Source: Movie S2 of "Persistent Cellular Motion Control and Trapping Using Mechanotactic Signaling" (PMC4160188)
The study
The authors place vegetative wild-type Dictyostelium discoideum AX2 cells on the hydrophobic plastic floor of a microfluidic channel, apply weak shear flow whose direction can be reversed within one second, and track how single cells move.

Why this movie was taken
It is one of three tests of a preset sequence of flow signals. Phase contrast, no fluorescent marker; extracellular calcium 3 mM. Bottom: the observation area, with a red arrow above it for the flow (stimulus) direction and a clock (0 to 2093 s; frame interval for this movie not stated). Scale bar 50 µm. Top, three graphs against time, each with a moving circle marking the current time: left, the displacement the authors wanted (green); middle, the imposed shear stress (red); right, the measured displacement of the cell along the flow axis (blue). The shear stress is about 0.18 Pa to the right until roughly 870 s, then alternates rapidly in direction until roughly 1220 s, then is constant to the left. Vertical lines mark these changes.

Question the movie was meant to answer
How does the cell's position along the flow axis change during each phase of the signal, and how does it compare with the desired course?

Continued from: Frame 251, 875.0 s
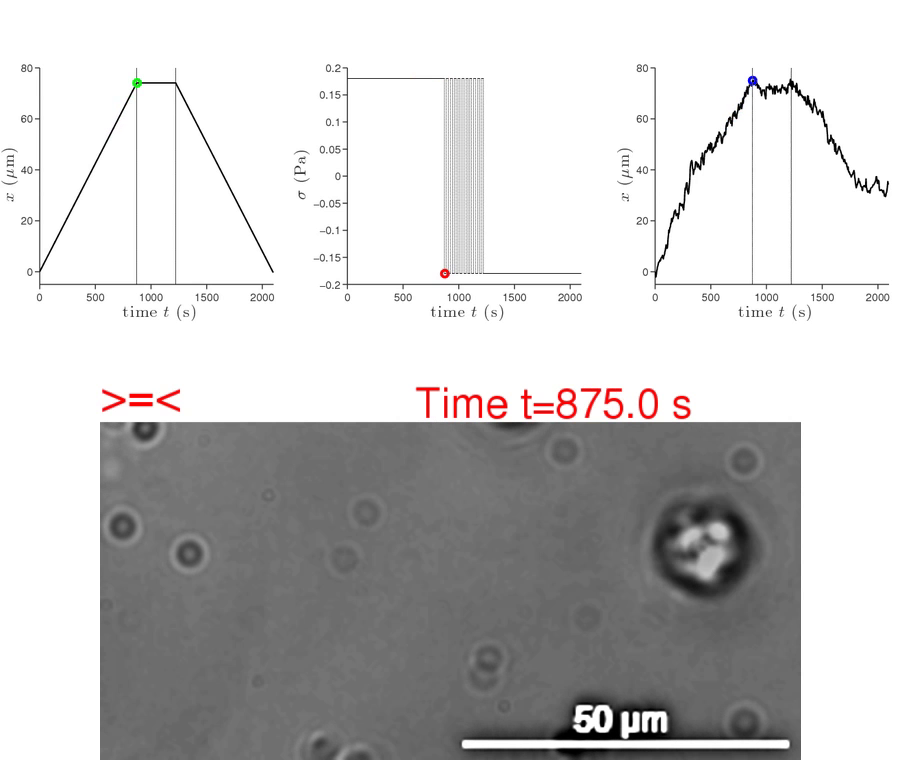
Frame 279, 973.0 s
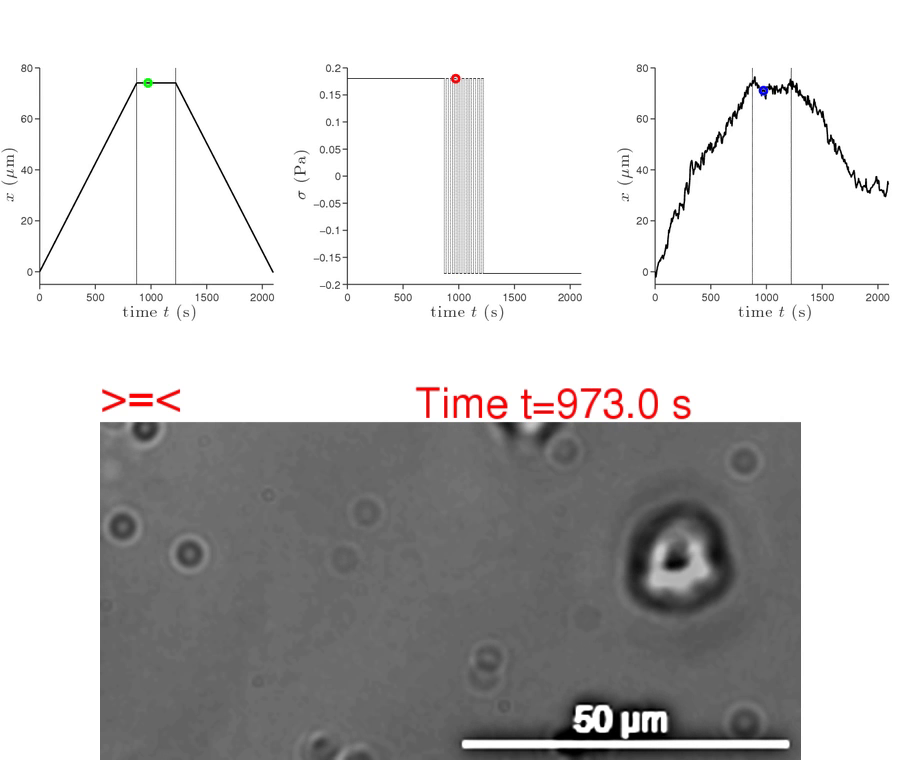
The amoeba stops advancing under alternating shear and keeps reshaping without committing to a front. At 892.5 s it briefly stretches along the flow axis, then compacts by 906.5 s. By 941.5 s it is elongated obliquely across the flow, yet it is rounded again at 955.5 s with no lasting pseudopod. Its cortex therefore remains active, and what it lacks is a persistent polarity. Each push probably ends before a flow-facing front can mature and grip.

The hold is imperfect: displacement peaks near 76 µm, slips to about 69 by 955.5 s and recovers to 71, against 74 desired. Most of this backward drift follows 924 s, so short-lived fronts or unequal grip may still move the body a few micrometres. At its first-phase average pace the cell would have gained about 8 µm, so this standstill supports the holding strategy, although spontaneous pauses also occurred under steady flow. The dark centre at 973 s may be a vacuole, but phase contrast cannot identify it.

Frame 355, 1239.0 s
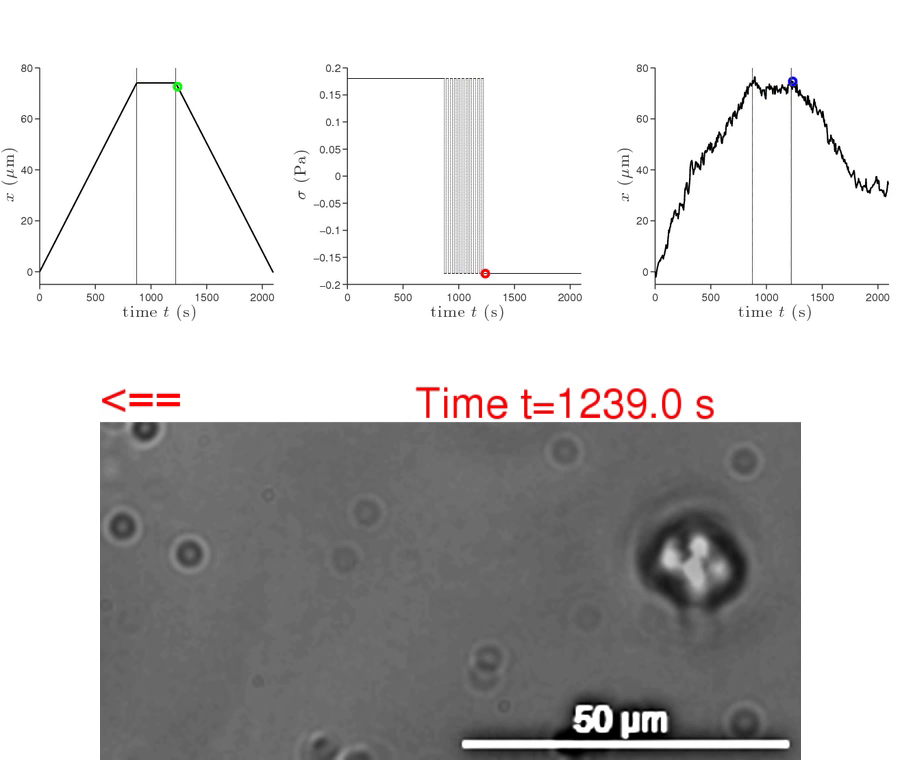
The alternating shear has now held the amoeba for its full course, about 350 s of pushes lasting 14 s each, without stopping it from changing shape. The cell elongates along the flow axis by 1018.5 s, is round by 1106 s, tapers toward the left by 1151.5 s and stretches across the flow by 1193.5 s, but none of these shapes becomes a lasting front. Its extensions stay short: few exceed about 4 µm, a length it passed roughly every 40 s under steady flow. In starved, unstimulated Dictyostelium a new pseudopod starts about every 15 s (PMC2668753), so each push lasts only about one pseudopod, probably too short for polarity to consolidate. The body does not swing back and forth with the pushes, which argues against simple sliding.

Measured displacement stays near 72 µm, with one brief dip to about 67 that the body outline does not share, then creeps to about 74.5. At its earlier pace the cell would have gained some 30 µm, and this standstill far outlasts the pauses seen under steady flow, so chance pausing alone is now a weak explanation.

At 1239 s, 28 s after the last reversal, the cell is compact with no leftward front, consistent with slow repolarisation. Faint strands on the flank where it tapered at 1193.5 s are probably retraction fibres still gripping the plastic, although a thin new protrusion is possible.

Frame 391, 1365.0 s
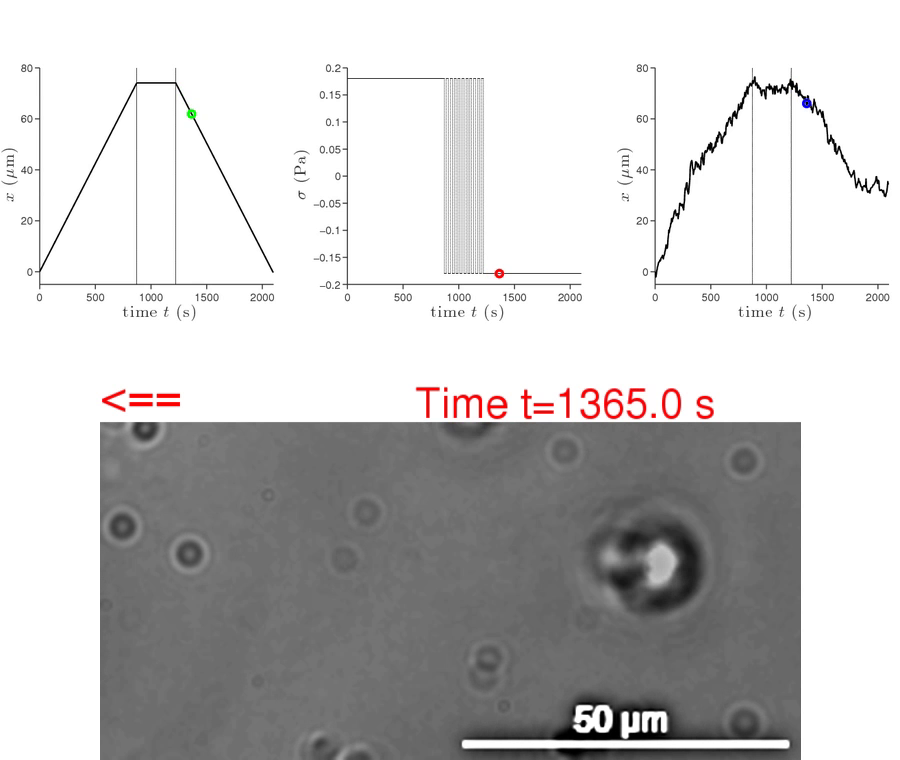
The amoeba has reversed course and is crawling with the leftward shear, but its new polarity builds gradually. Its downstream edge has not moved forward by 1260 s, when the body instead tapers obliquely toward its upstream end, probably the forming rear. By 1281 s the body has shifted about 2 µm left, mainly at the rear, 70 s after the last reversal, which fits the slow repolarisation expected.

Progress then comes in steps: the cell lengthens along the flow by 1302 s, and by 1323 s its rear has drawn in about 2 µm while the front slips back slightly. This favours cycles of actin-driven extension and myosin II contraction over steady sliding, although drag may help a body this compact. A distinct leftward front emerges only at about 1351 s and reaches some 5 µm by 1354.5 s, a pale, probably thin lobe containing some granular cytoplasm; it is still out at 1365 s. Earlier movement therefore relied on low, broad extensions.

Displacement falls from about 74.5 to 66 µm against 62 desired, so the cell is reversing but falling behind. The flank strands vanish within about 4 s of 1239 s, so whatever they were, they released quickly; their identity stays unsettled.

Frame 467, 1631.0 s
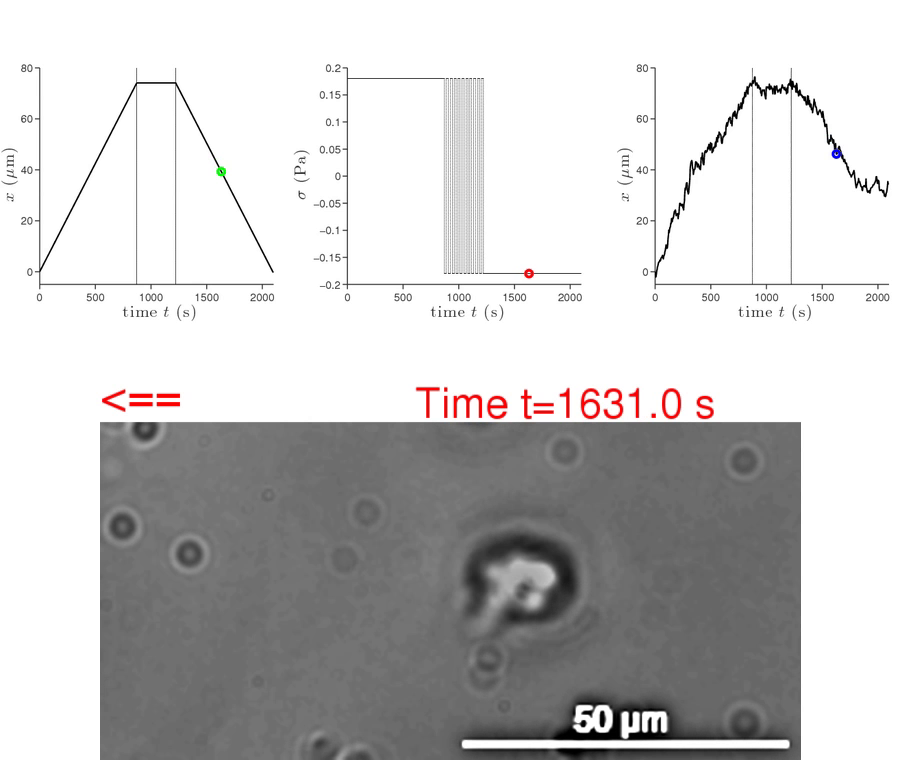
The amoeba turns a hesitant reversal into brisk leftward crawling, mainly after about 1500 s. It first sends two oblique, granule-filled pseudopods toward the same flank. The one at 1400–1414 s is drawn in by 1421 s, its leading edge retreating about 6 µm while the rear hardly moves. A second, about 9 µm long at 1459–1470 s, is also lost, though the rear then gains about 2–3 µm. Both probably gripped poorly.

The cell is compact at 1498 s, then extends a straight downstream pseudopod about 10 µm long at 1512–1526 s. As this collapses by 1533 s the rear moves up about 5 µm, and a new lobe rises across the flow. That lobe swings downstream and carries the cell into a shape about 26 µm long at 1550–1554 s. The waist might suggest division, but granular cytoplasm flows into the front and displacement drops 7 µm, the largest step of the return. From 1568 to 1589 s a narrow process points nearly across the flow without leading, and by 1631 s the cell has stretched along the flow behind a paler oblique front.

Displacement falls from 66 to 46 µm. The lag behind the desired course peaks near 13 µm at about 1508 s, then shrinks to 7, so the shortfall so far reflects a slow start.

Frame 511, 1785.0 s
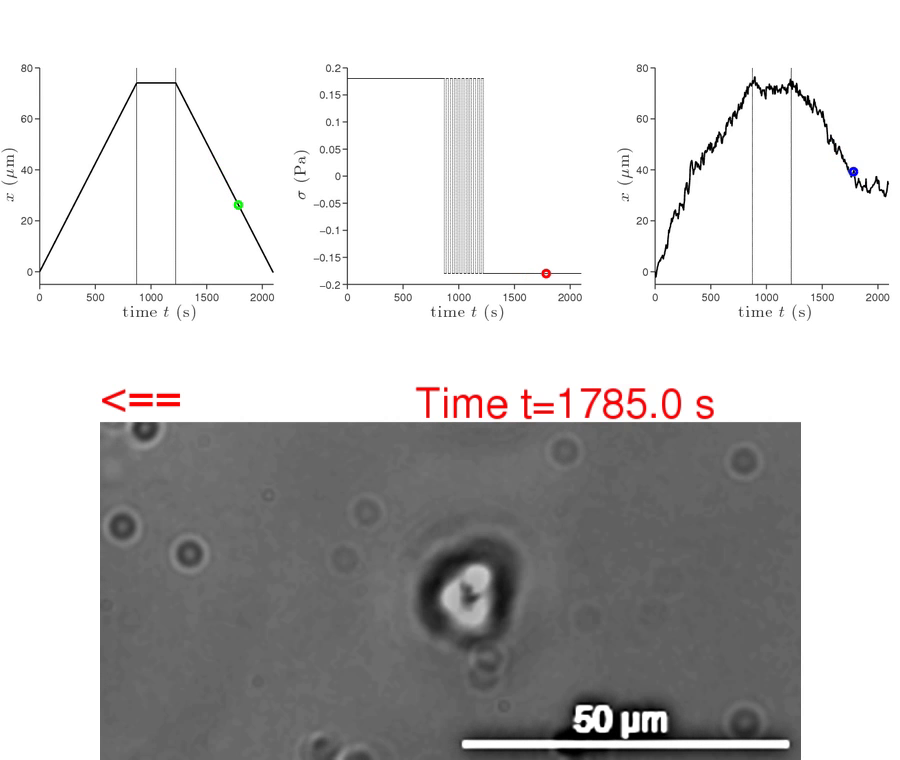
The amoeba still crawls with the leftward shear, but loses ground by spending time on sideways fronts. Its 1631 s oblique front fails: by 1655.5 s the downstream edge has pulled back about 3 µm without the rear following, leaving a small pale protrusion nearly across the flow. A new lobe toward the opposite flank at 1683.5 s is productive. It broadens into the body by 1708 s with its leading edge holding, and the rear draws in another 4 µm or so by 1732.5 s, probably through myosin II contraction against a gripping front.

A thin downstream lobe then gives way to a long pseudopod almost perpendicular to the flow at 1760.5 s, withdrawn by 1785 s with no gain. The cell remains motile, so weak directional bias or poor grip explains this stall better than lost protrusive activity.

Displacement falls only from 46 to 39 µm while the desired course drops from 39 to 26. The lag, now 13 µm, therefore no longer reflects just a slow start, as I suggested at 1631 s.

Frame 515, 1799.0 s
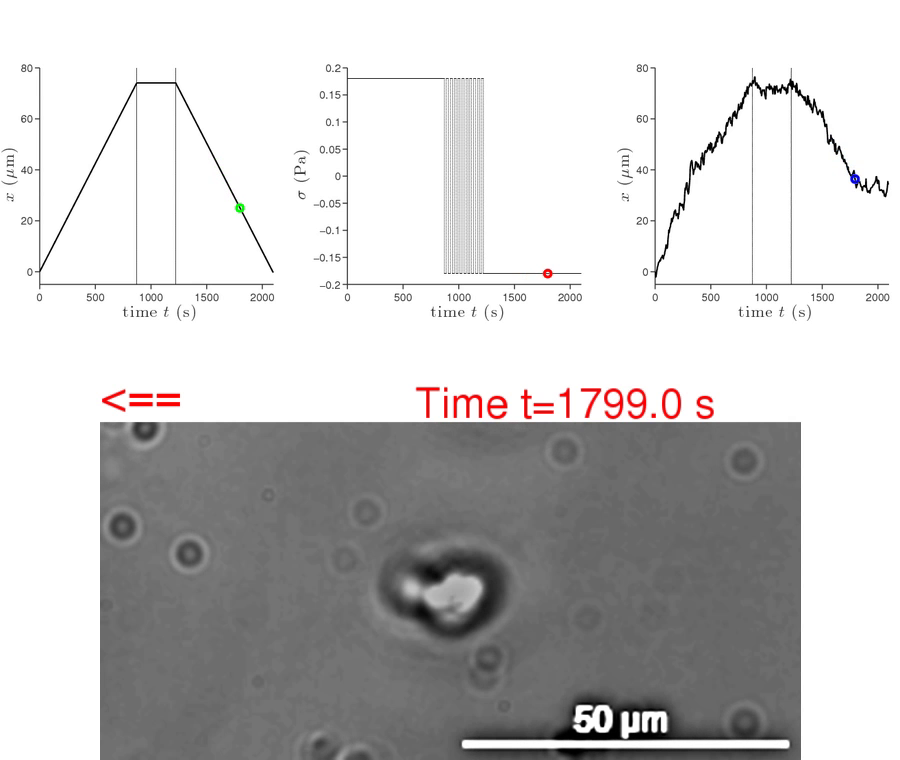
The amoeba ends its stall by turning back to the flow axis and pushing out a front almost straight downstream, so its protrusive machinery and its response to the flow were both still available. Stretched partly across the flow at 1785 s, it tilts by 1788.5 s and is squarish by 1792 s, with a broad downstream edge. A small protrusion bulges from this edge by 1795.5 s and becomes a rounded lobe behind a narrow neck by 1799 s.

The front advances 5–6 µm in all, about 3 µm of it in the last 3.5 s. Actin polymerisation probably drives it, but that burst is fast enough for pressure-driven blebbing to have contributed; without an actin marker the two cannot be separated.

The rear draws in about 2 µm, probably by myosin II contraction, with drag possibly helping. Displacement falls from 39 to 36.5 µm, partly real movement and partly shape change, trimming the lag behind the desired 25 µm to about 11–12 µm. Whether this lobe grips is not yet visible.

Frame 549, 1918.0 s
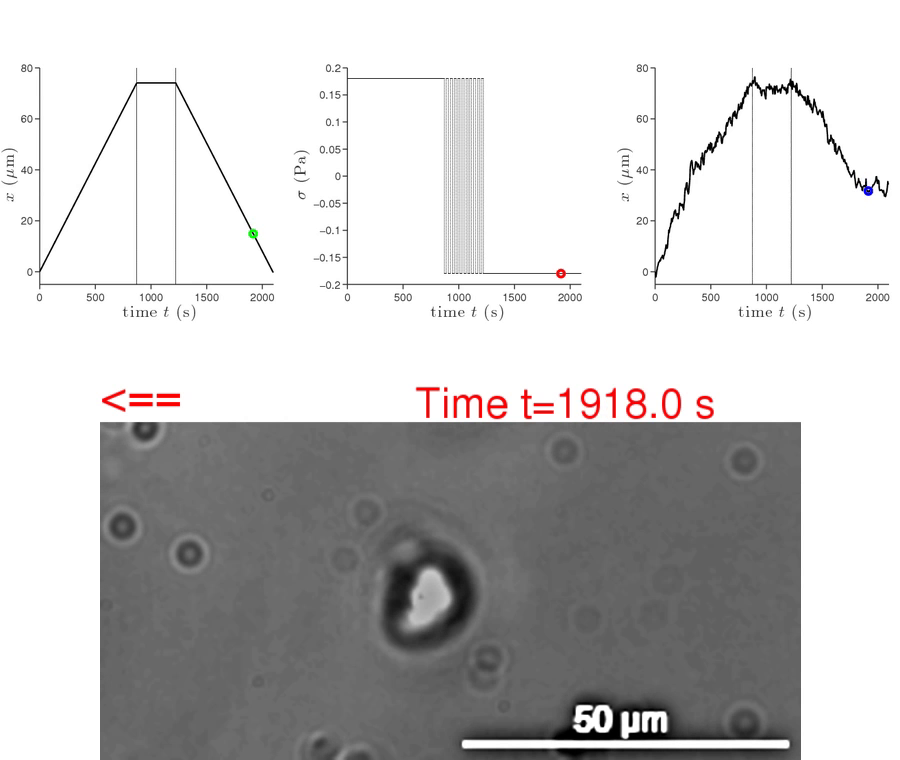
The amoeba keeps making downstream fronts but wins little ground with each. The 1799 s lobe does not hold: by 1820 s the leading edge has pulled back about 3 µm while the rear gains only 1–2 µm, and the cell is lengthened across the flow. By 1858.5 s it has pushed out a broad front of about 6 µm, partly filled with granular cytoplasm. By 1879.5 s this has shrunk to two faint prongs around a notch, probably a collapsing or splitting front, though a macropinocytic cup could look similar. The rear barely moves meanwhile.

By 1897 s the cell is compact, and at 1918 s only a small pale bump remains on one downstream flank. The rear finishes about 5 µm ahead of 1799 s but the front has no net gain, so contraction has mostly shortened the cell along the flow. Displacement falls only from 36.5 to 32 µm, against 15 desired. Since fronts here still point downstream, poor grip explains the widening 17 µm lag better than lost flow sensing, though adhesion itself is not visible.

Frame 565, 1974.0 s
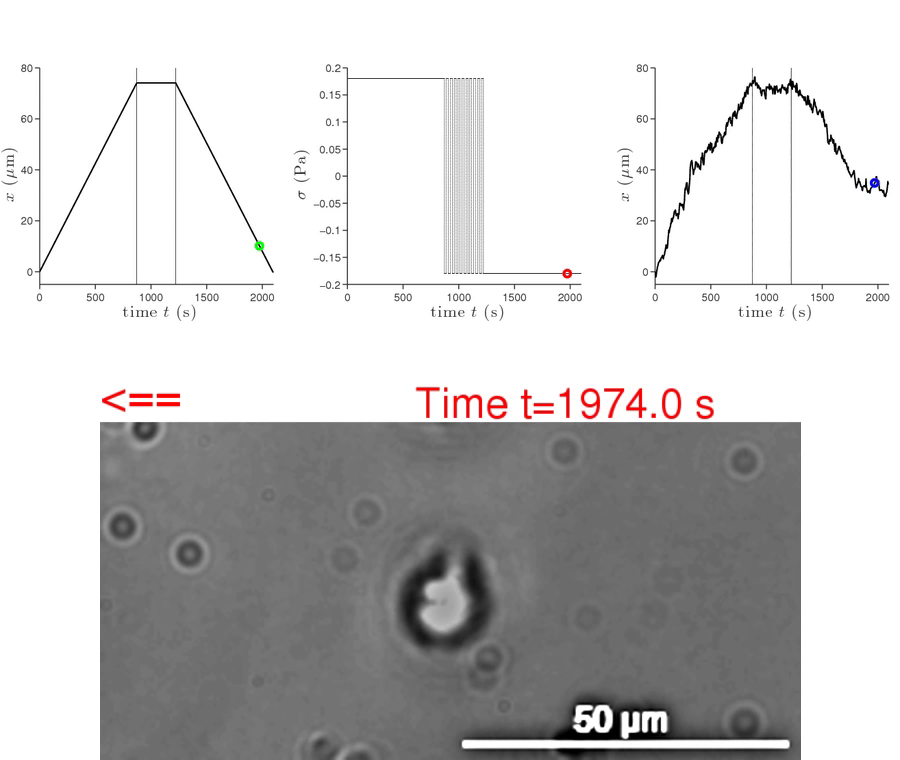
The amoeba stops following the flow and shifts slightly against it, while small fronts come and go mostly across the flow. The pale bump seen at 1918 s persists to 1928.5 s and is gone by 1935.5 s, when another small bump appears nearer the opposite downstream flank. By 1956.5 s bright cytoplasm fills a lobe toward that flank, which shrinks to a knob by 1963.5 s and disappears. At 1974 s the cell is compact again, its pale interior opening toward the first flank, possibly a new protrusion or a cup.

The upstream edge moves outward first, by about 1 µm at 1935.5 s, and the downstream edge withdraws after 1946 s, leaving the whole body about 2–2.5 µm upstream. Drag alone cannot produce this, so actin-driven extension and contraction against remaining adhesions probably did. Displacement rises from 32 to 35 µm, against 10 desired.

My preference for poor grip over weakened flow guidance was therefore too strong; loss of directional bias now looks at least as likely.

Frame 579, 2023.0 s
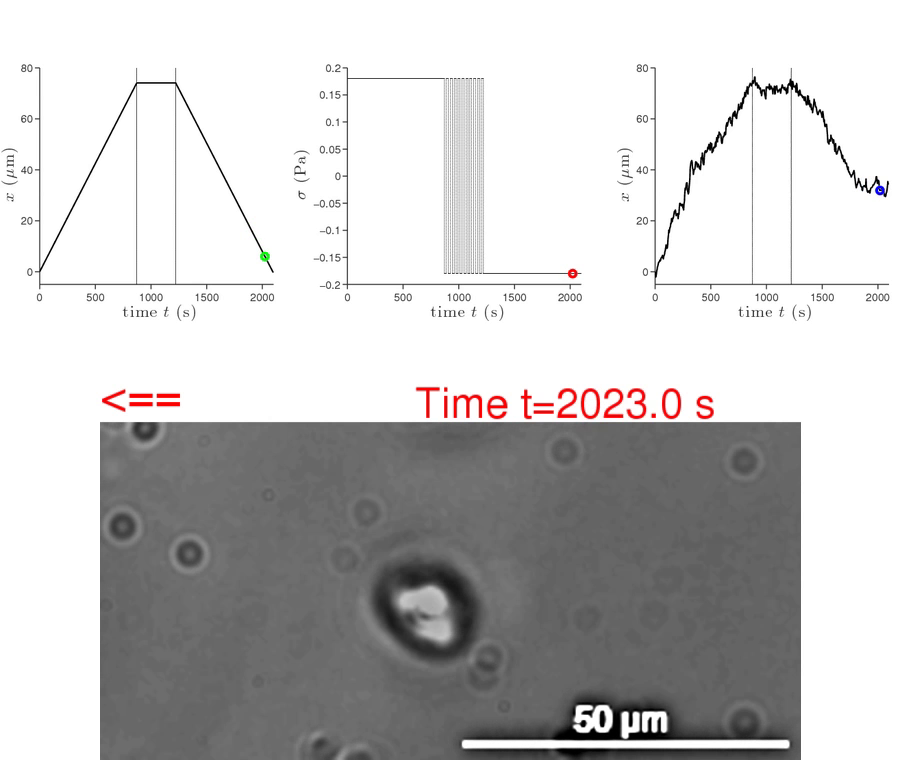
The amoeba drops its sideways front and steps downstream again, so its directional response was weakened rather than lost. The pale opening at 1974 s extends by 1981 s into a necked, rounded cap pointing across the flow, which favours a new protrusion over a cup. As this shrinks at 1991.5 s, the cell pushes out a granule-filled wedge downstream, advancing its leading edge about 2 µm, which suggests competition between fronts. The sideways cap is gone by 1998.5 s.

The wedge blunts by 2005.5 s with no gain at the rear. By 2016 s, however, the front has moved about 3 µm and the rear about 2.5 µm, probably because myosin II contraction released old contacts, with drag assisting. The cell then holds that ground as a compact oval tilted to the flow, with no distinct pseudopod.

Displacement rises from 35 to about 37 µm, then falls to 32, merely returning to its 1918 s value. With the desired course at 6 µm, the lag remains about 26 µm: occasional steps now mostly recover lost ground.

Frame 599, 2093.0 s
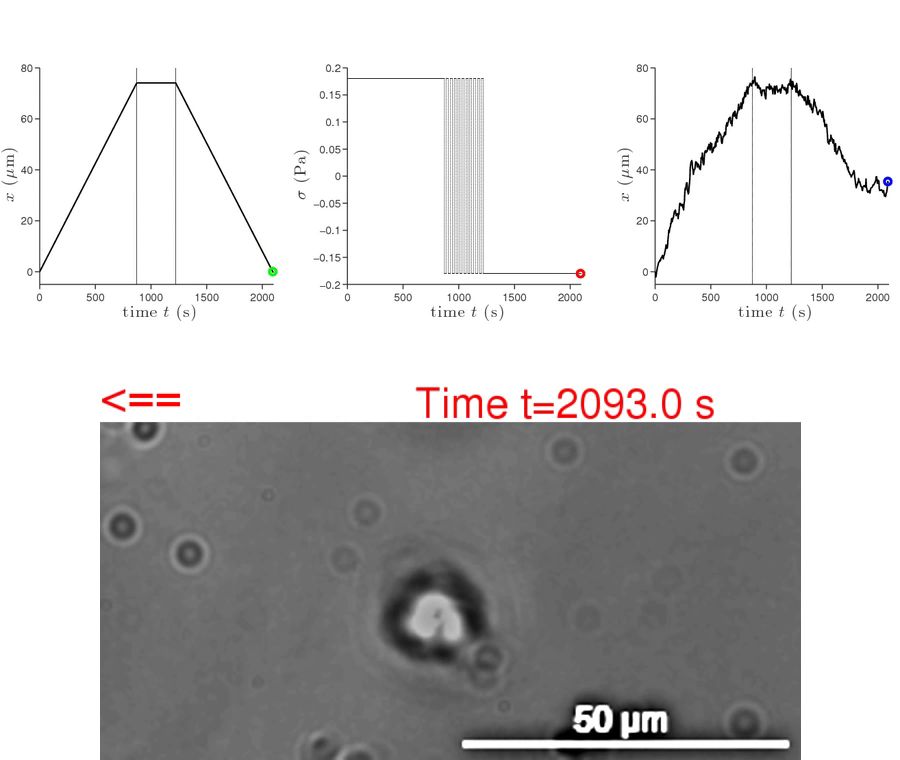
The amoeba ends the run with a large downstream pseudopod that wins no ground. It is round from 2033.5 to 2047.5 s, then by 2058 s pushes a necked, granule-filled pseudopod obliquely downstream, which reaches about 10 µm by 2068.5 s. By 2082.5 s this has shrunk to a faint cap on the flank, and it is essentially gone by 2093 s. The rear does not follow: after 2047.5 s it shifts upstream, ending about 1 µm behind its 2023 s position. The cell therefore still assembles flow-facing fronts, probably by actin polymerisation, but this one probably gripped too weakly for myosin II contraction to pull the body forward.

Displacement dips to about 30 µm with the extension, then rises to 35.5 as it retracts, so much of this swing is shape change. Overall, the cell met the desired 74 µm outward, held within a few micrometres, but returned only about half the distance. Shear thus steers by bias, with front success and directional persistence limiting how faithfully one cell follows; this movie alone cannot say why the return failed.

